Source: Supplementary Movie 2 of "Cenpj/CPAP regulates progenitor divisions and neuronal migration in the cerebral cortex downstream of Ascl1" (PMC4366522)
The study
The authors knock down Cenpj, a gene mutated in human primary microcephaly, in embryonic mouse cortex by electroporating short-hairpin RNA (shRNA), and examine dividing progenitors, migrating neurons and their microtubules. They also study its relation to the transcription factor Ascl1.

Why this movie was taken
It is part of the tests of microtubule dynamics in cultured cortical neurons. It shows live a neuron co-electroporated with Cenpj shRNA and EB1-GFP, after two days in vitro. EB1-GFP (green) binds the growing ends of microtubules, where it can appear as small moving spots called comets. Supplementary Movie 1 is the matching neuron with control shRNA. This file is a single panel of 120 frames, 144 by 100 pixels, with no printed clock, label or scale bar in the frames seen; the frame interval and scale are not given in the text available. The text does not say which part of the neuron is in view.

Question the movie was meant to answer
How do EB1-GFP comets appear and behave in a neuron with Cenpj knocked down, compared with a control neuron?

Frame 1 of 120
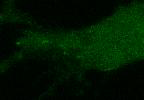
This cultured cortical neuron's shape rests on a microtubule array that is continually rebuilt, and EB1-GFP reports where that rebuilding happens. EB proteins recognise the GTP-like tubulin lattice just behind a growing plus end and exchange on and off it within a second or so. A growing end therefore carries a short comet that vanishes when growth pauses or collapses, while unbound EB1 fills the cytoplasm. Cenpj (CPAP) binds tubulin and is best known for controlling centriole length; in vitro work shows that it can track and cap plus ends, slow their growth about fourfold and suppress catastrophes (PMC11756378). Its knockdown here asks whether neuronal microtubules grow differently without it; faster but less persistent growth would be one expectation.

The neuron's broad, evenly filled part, probably the soma or a thick process base, narrows into a dimmer process, with fainter neurites near its tip. The even fill is mostly soluble EB1-GFP, strongest where the cell is thickest. A compact spot near the far end of the narrow part, a short streak behind it and a few weaker spots, including one along the edge of the broad part, are candidate growing ends. Only movement can confirm them as comets; fine texture in the broad part is probably compression. One frame gives neither speed nor direction, and any knockdown effect needs the control movie.

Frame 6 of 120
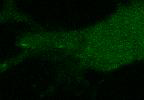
Microtubules in this neuron are polymerising outward, with their growing plus ends pointing away from the broad part. The short EB1-GFP streak in the narrow process advances frame by frame until it nears the far end, keeping its compact, slightly elongated form. A second EB1-GFP spot travels outward along the thin lower extension, so at least two ends grow in separate branches at once. Steady one-way movement fits tip growth better than diffusion, though sliding of whole microtubules cannot be excluded. If the broad part is the soma, these ends are plus-end-out, as in axons. Outward comets are also the majority in early neurites in other work, even though those neurites hold microtubules of both orientations (PMC12718633).

The compact spot I listed at the far end does not advance; it flickers in place and fades, so it may be a stalled end rather than a travelling comet. Spots nearer the broad part are too intermittent to track. Cenpj knockdown therefore leaves persistent plus-end growth possible here, but whether its speed or duration is altered needs the frame interval, scale and control.

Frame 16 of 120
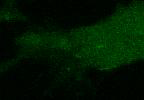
The microtubule that reached the process tip probably turns there and grows on toward the lower extension. Its EB1-GFP comet slows at the far end and breaks up for a frame, then a spot reappears in steps down the lower side of the tip for about three frames before fading. A second end could account for the reappearance; the fading fits loss of the GTP-like cap, although leaving the focal plane would look the same. The spot halfway along the process creeps farther outward with a second one behind it, then neither can be followed. The earlier comet in the lower extension moves out to the limit of view, so its loss need not mean that growth stopped.

The process then lacks distinct comets until a spot brightens near its base and blurs by the current frame. Growth continues elsewhere during this lull: a comet follows the upper margin of the broad part toward the process for about seven frames, and a new streak appears inside the broad part. Beyond the upper side of the tip, another comet enters the view along a faint neurite that crosses past the process and leaves again. It does not come from the process, so that neurite may belong to another cell or to a branch joining out of view.

The even soluble fill persists, so the lull probably reflects few ends in focus. It cannot yet be attributed to Cenpj knockdown.

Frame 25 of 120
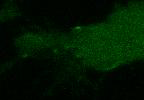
Microtubule growth has resumed in the narrow process, so the earlier lull was a gap between growth runs rather than a shutdown. The inner EB1-GFP streak now has a track: it shifts toward the process over about five frames, as expected of a plus end growing out of the broad part. Another comet, probably continuing the spot that brightened near the process base, advances midway along the process and sharpens into a streak. It then slows for a frame and runs on along the lower side to the corner of the tip in the current frame, a nearly unbroken run through most of the process length.

A dimmer spot behind it creeps along the same route and then barely moves; the spot now midway along the process lies at the same place, so a slow or paused end is likelier than a fresh one.

One EB1-GFP spot, at the upper margin where the process begins, brightens without net advance. A growing end should move, so this may be a stalled end, growth through the focal plane or a membrane fold. The lower edge stays as a fixed contour, so I no longer favour it as a growing end. Outward growth therefore continues with Cenpj knocked down.

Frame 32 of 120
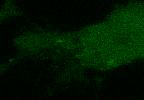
Microtubules are growing outward into separate parts of the cell's far end. One EB1-GFP comet leaves the far lower side of the process and runs into the lower extension, its spot reappearing farther out through most of the interval. This continues the run that crossed the process, giving the clearest evidence so far of sustained growth with Cenpj knocked down. Another comet appears as a bright streak near the upper side of the process tip, takes shortening steps to the far end and fades within about three frames, as expected of an end that stalls or leaves focus at the cell edge.

A further comet emerges near the process base, faint at first, then a sharp streak that moves outward over the last two frames. Its final step is longer than those of the lower-extension comet, although growth tilted out of the focal plane would make a comet seem slower.

The mid-process spot fades in the next frame. The upper-margin spot, which I said was not advancing, creeps outward and inward, then fades as the cell edge there draws in; a small membrane fold relaxing is now likelier than a stalled end. A single-frame spot inside the broad part has no track, and a diffuse patch near its lower edge shifts once toward the process.

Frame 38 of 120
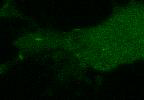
Microtubule growth in the narrow process now looks intermittent rather than smooth. The EB1-GFP comet advances for one frame, is lost, reappears where it was last seen, then runs outward through the last three frames as a sharp streak. One plus end may have paused, shed its EB1 and resumed growth; a second microtubule following the same route, or a brief loss of focus, would look much the same.

The lower-extension comet keeps moving outward until it is lost near the limit of view. Behind it, a new EB1-GFP spot appears beside the tip of the process and creeps toward that extension, then barely moves. It may be a slow end turning into the branch, though a membrane fold is possible.

Along the upper margin at the process base, another signal sharpens into a streak and shifts outward over three frames, so a growing end beneath the membrane is plausible here, and my earlier preference for a fold there is less secure. In the broad part, the patch near the lower edge fades, then a spot reappears progressively nearer the process along that edge, sharpening in the last two frames; this is probably another growing end, though the gap leaves the link uncertain. Whether Cenpj loss promotes pausing needs the control.

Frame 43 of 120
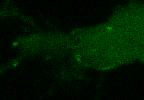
Several microtubules are growing outward at once, and the one in the narrow process has now reached the tip. Its EB1-GFP comet advances in every frame with a mid-interval spurt, then takes shorter steps and becomes a compact spot at the far end. Resistance at the cell edge may be slowing polymerisation, though growth tilted out of the focal plane would look similar.

A second comet leaves the lower edge of the broad part and runs toward the process base, so growing ends do use that edge and I was too quick to dismiss it; the fixed contour remains behind. By the current frame the comet is beside a nearly stationary spot. Beside the lower extension, the earlier spot fades and a brighter one appears slightly farther back, then moves out faster into the branch, favouring a growing end over a fold.

The upper-margin signal only creeps and fades, so it remains ambiguous. A new streak in the upper broad part shifts outward over two frames. Cenpj knockdown has not prevented concurrent plus-end growth here.

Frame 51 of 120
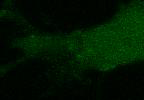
Growth runs are ending where microtubules meet the cell's narrow parts, while new ones begin only in the broad part. The EB1-GFP spot at the process tip stops advancing, dims and is lost within about three frames, as expected if an end stalled at the cell edge loses its GTP-like cap. The lower-extension comet barely advances and vanishes over the same frames, so its faster run was short; loss of focus could look the same in both.

At the lower side of the process base, the nearly stationary spot persists while a faint comet from the broad part runs up behind it and appears to merge. The spot then fades, with no clear comet continuing beyond it. Microtubules may be pausing or shrinking where the cell narrows, or passing out of focus. The upper broad-part streak shows intermittent outward growth, reappearing closer to the process before fading. Deep in the broad part, another comet enters the view and moves outward just inside the lower edge for about five frames, then becomes too faint to follow securely.

Late spots at the tip and the distal process margin have no track. The narrow process thus has a lull while ends still grow behind it. Similar lulls recovered earlier, so this one cannot be credited to Cenpj loss.

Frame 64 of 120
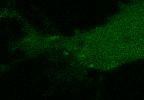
Microtubule growth has recovered again, with growing ends entering the process along both margins of the broad part. The clearest EB1-GFP comet starts just inside the upper margin, passes the process base and runs well into the process as a thin streak. It takes long steps at first, then shorter ones once inside, so polymerisation may slow where the cell narrows, though tilt out of focus could look similar. This sustained run shows that growing ends use the upper margin, making a fold less necessary to explain the earlier signals there.

A second comet probably follows the lower edge: a spot flares, spreads and reappears progressively nearer the base, although it is weak in places against the fixed contour.

At the lower side of the base, EB1-GFP brightens repeatedly in nearly the same place, and a spot slightly farther out then holds its position. Successive ends may be pausing there. Cenpj knockdown still permits long growth runs; their speed awaits the control.

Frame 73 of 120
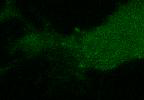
One microtubule is growing slowly around the lower corner of the broad part, while the growth runs inside the process end. The lower-edge EB1-GFP comet I called probable is lost for a frame, reappears where it was, then moves progressively toward the process base. It brightens where the edge ends, hesitates and shortens its steps. This track strengthens the case for a growing end; the slowing could reflect resistance where the cell narrows, or tilt out of focus.

In the broad part, not all growth points toward the process. A bright EB1-GFP comet enters from the far upper side and runs across the cell for about six frames, roughly at right angles to the process, before it is lost. Microtubules therefore also extend across the probable soma, as expected of an array that fills a cell body as well as its neurites.

The long upper-margin run continues outward for a few frames, fading until it is lost, as expected of a pause or collapse. The spot that held position beyond the lower base stays put briefly, then disappears, consistent with a stalled end losing its cap.

A small projection on the upper margin brightens only in the current frame; an end may have just entered it. Slow and fast runs thus coexist with Cenpj knocked down; whether the slow one is abnormal needs the control.

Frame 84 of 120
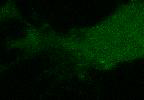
Growing microtubule ends keep entering the narrow process while the slow run at the lower base stops. The spot just beyond the base at the previous frame advances as a streak, then a compact EB1-GFP spot, with shortening steps before it is lost. A later spot near the tip is too far ahead to be linked with confidence.

Beyond the upper side of the tip, EB1-GFP comets again travel along the faint neurite that crosses past the process. They enter at one limit of view and leave at the other within about five frames, in the same direction as the one seen early in the movie. A thin strand seems to link this neurite to the process, but no comet passes along it here, so these ends cannot be read as growth out of this process.

The lower-base comet briefly elongates and disappears, consistent with a pause or collapse, or loss of focus. Another end follows the lower edge of the broad part from deep within it: its signal shifts toward the base through most of the interval and finishes as a sharp spot just inside the margin. In the upper broad part, a spot reappears farther along the line of the earlier crossing run. The upper projection flickers and fades in place, weakening my suggestion that an end had entered it. Growth thus persists along several routes with Cenpj knocked down.

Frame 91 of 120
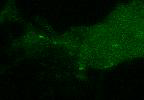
Microtubules are growing outward along two routes at once, and the narrow process now carries two growing ends in succession. A pair of EB1-GFP spots appears near the process base, merges into one bright signal, then separates into a leading comet and a trailing one. The leader makes one long step, then shorter ones into the outer process; the trailer follows nearly the same path, weaker and intermittently. The shaft of the process is now about a third narrower than at the start, so its ends have less room to take separate paths. Existing microtubules may guide them too; this movie cannot separate the two.

The probable lower-edge end from the previous frame is confirmed as a comet: it advances in even steps around the lower corner, is lost briefly, and reappears at the base about where that pace would place it. This makes one sustained run likely, though a second end could account for the reappearance.

A spot in the broad part shifts toward the process over the last three frames, a provisional track; a fresh lower-edge streak has none yet. Repeated, paired growth shows that Cenpj knockdown leaves new runs possible; their speed and frequency await the control.

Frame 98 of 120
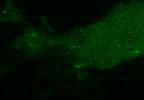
Growth in the narrow process passes from one microtubule to the next, while ends keep arriving along the lower edge of the broad part. The leading EB1-GFP comet takes two more short outward steps, then is lost within a few frames, consistent with a stall or loss of focus near the tip. The trailer is faint and broken, but spots appear progressively farther out along its path to the lower tip region, so its run probably continued. A third spot starts behind the trailer near the base and appears again farther along the same path, so it is probably another end using this route. The upper streak now at the tip has no track.

The confirmed lower-edge comet slows at the base and fades. A streak later follows the same edge, and a sharp comet now sits at the base; one end may link them, but a gap leaves that uncertain. Farther back along the edge, a bright end shifts toward the process over the last frame, a provisional outward track. The spot inside the broad part takes one or two more outward steps before vanishing, which completes a short run.

Cenpj knockdown has not stopped this turnover. Frequent fading near narrow regions invites comparison with the control, but is not itself evidence of a defect.

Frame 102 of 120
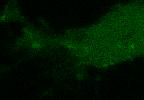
Growing ends in the narrow process are moving at clearly different paces, so microtubules in this small region are not slowed or stopped together. An EB1-GFP comet, probably the third of the succession, advances in fairly even steps toward the lower tip over the last three frames. At the base, another creeps outward along the same route, taking much smaller steps and weakening for a frame. The slow one may meet more resistance or partly capped growth, though tilt out of focus could contribute.

The upper tip streak now has a track: it takes two outward steps toward the upper corner of the tip, then is lost, leaving only weak signal there. The comet at the lower base likewise shortens its steps and fades, so both resemble growth that stalls or collapses. In the faint neurite crossing beyond the tip, a spot again runs the same way as earlier ones, then sits at the limit of view.

The bright lower-edge end advances once before being lost; later spots inside the broad part cannot be linked to it reliably. Whether this mixture of paces reflects Cenpj knockdown needs the control.

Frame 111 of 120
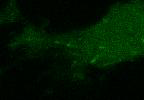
A microtubule in the broad part is making a long growth run toward the lower corner while the runs in the outer process end. Its EB1-GFP spot probably starts deep in the broad part and shifts obliquely toward the lower margin. It becomes a tilted streak beside the corner in the current frame, its later steps longer than the middle ones. Gaps and nearby spots leave the earliest links uncertain. A second bright spot ahead of it has no secure continuation.

The lower-tip comet takes one short step and is lost, consistent with stalling or loss of focus. The spot in the neurite crossing beyond the tip vanishes at the limit of view and has probably left it, so its loss says nothing about growth ending.

The signal at the process base stops creeping, disappears, then returns repeatedly in almost the same place. I would now call it a paused end, or successive ends passing a shared site, rather than sustained slow growth. A new spot lies ahead of it without a reliable track, as do brief spots in the lower projection. Cenpj-depleted microtubules can thus still grow persistently, but pausing at narrow regions needs the control.

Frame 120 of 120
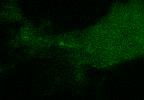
Microtubule growth continues outward as the movie ends, and the narrow process carries one end to its outer part and then another just past its base. The EB1-GFP spot that lay ahead of the base signal now has a track: it is lost for a frame, creeps, then brightens and runs outward in longer steps before fading near the outer process. Behind it, a streak crosses the broad part in fairly even steps, reaches the base and seems to hold there for about two frames; a comet with a tail is then seen well inside the process, farther on than one usual step. A pause and rescue would explain this, though a second end on the same route would look similar, and the jump leaves that open.

The lower-corner comet shortens its steps and is lost, consistent with a stall or loss of focus. The signal at the process base stays put for several frames, then disappears before the last comet passes that site, strengthening the case for a paused end. A spot deeper in the broad part shifts outward, faster later, then vanishes.

Across this movie, trackable ends in the process of this Cenpj-knockdown neuron grow outward, with repeated hesitations at narrow regions, while a few in the broad part grow across it. Growth therefore persists; whether its speed, duration or pausing is altered requires calibrated comparison with the control.

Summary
This neuron kept renewing its microtubules throughout the movie. EB1-GFP marked growing plus ends as brief comets, while soluble EB1-GFP filled the thicker broad part. Times are frame numbers because the interval is unknown. Comets advanced outward in the narrow process and lower extension by frame 6. Growth in the process then came in bouts: lulls around frames 12–14 and 46–51 were followed by recovery, while ends still grew in the broad part. One comet probably ran from the process base into the lower extension (frames 15–36), and another reached the tip by frame 43. Others followed both margins of the broad part, including a lower-edge run over frames 72–93. One crossed the broad part at right angles to the process (frames 65–71). Two comets, probably followed by a third, used one route in the process in frames 85–103, as its shaft narrowed by about a third. Comets beyond the tip (frames 8–12, 74–79, 94–104) travelled along a neurite crossing the view and did not come from this process. Runs often slowed or faded near the process base and tips, consistent with stalling, collapse or loss of focus. If the broad part is the soma, as is likely but unconfirmed, the ends in the process were plus-end-out.

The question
The movie answers this partly. With Cenpj knocked down, EB1-GFP comets still form as spots or short streaks, and those in the process move outward along several routes. The control movie shows a thick, branching neurite without an obvious soma. Its comets also run mainly one way, with a few in the opposite direction in thin side neurites (for example its frames 59–72). At similar signal-to-noise it shows about twice as many EB1 spots per frame, and its comets take somewhat shorter steps: knockdown comets move roughly 15–25% farther per frame. If both movies share interval and scale, which is not stated, faster growth would fit the in vitro finding that CPAP slows plus ends and suppresses catastrophes (PMC11756378). This is one neuron of each kind, different regions are in view, and soma haze hides comets in the knockdown. The difference is therefore a lead, not a result. Pausing and run length could not be compared reliably because comets crowd together in the control, and knockdown in this cell is not measured.

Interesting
1. Comets repeatedly slow or hold at the process base and lower corner (frames 43–73, 98–118). Mechanical resistance or local capping and stabilising factors could create pause sites. The recurrence is moderately certain, its cause unknown. Faster volumetric EB1 imaging with a tubulin label, in control, knockdown and rescue neurons, would separate pauses from focus changes.

2. Successive comets share routes, as in the process in frames 85–103 and along the lower edge. Existing microtubules, the cell cortex or the narrowing shaft may guide new growth. The shared paths are fairly secure; guidance is a guess. Super-resolution tubulin imaging after EB1 tracking, or perturbing microtubule–actin crosslinkers, could test this.

3. Neighbouring ends grow at different paces in the process (frames 98–102). Individual ends may carry different regulators, although tilt could mimic this; confidence is low. Three-dimensional two-colour imaging of EB1 and near-endogenous tagged Cenpj in control neurons could test whether Cenpj-bearing ends grow more slowly, with knockdown as the comparison.

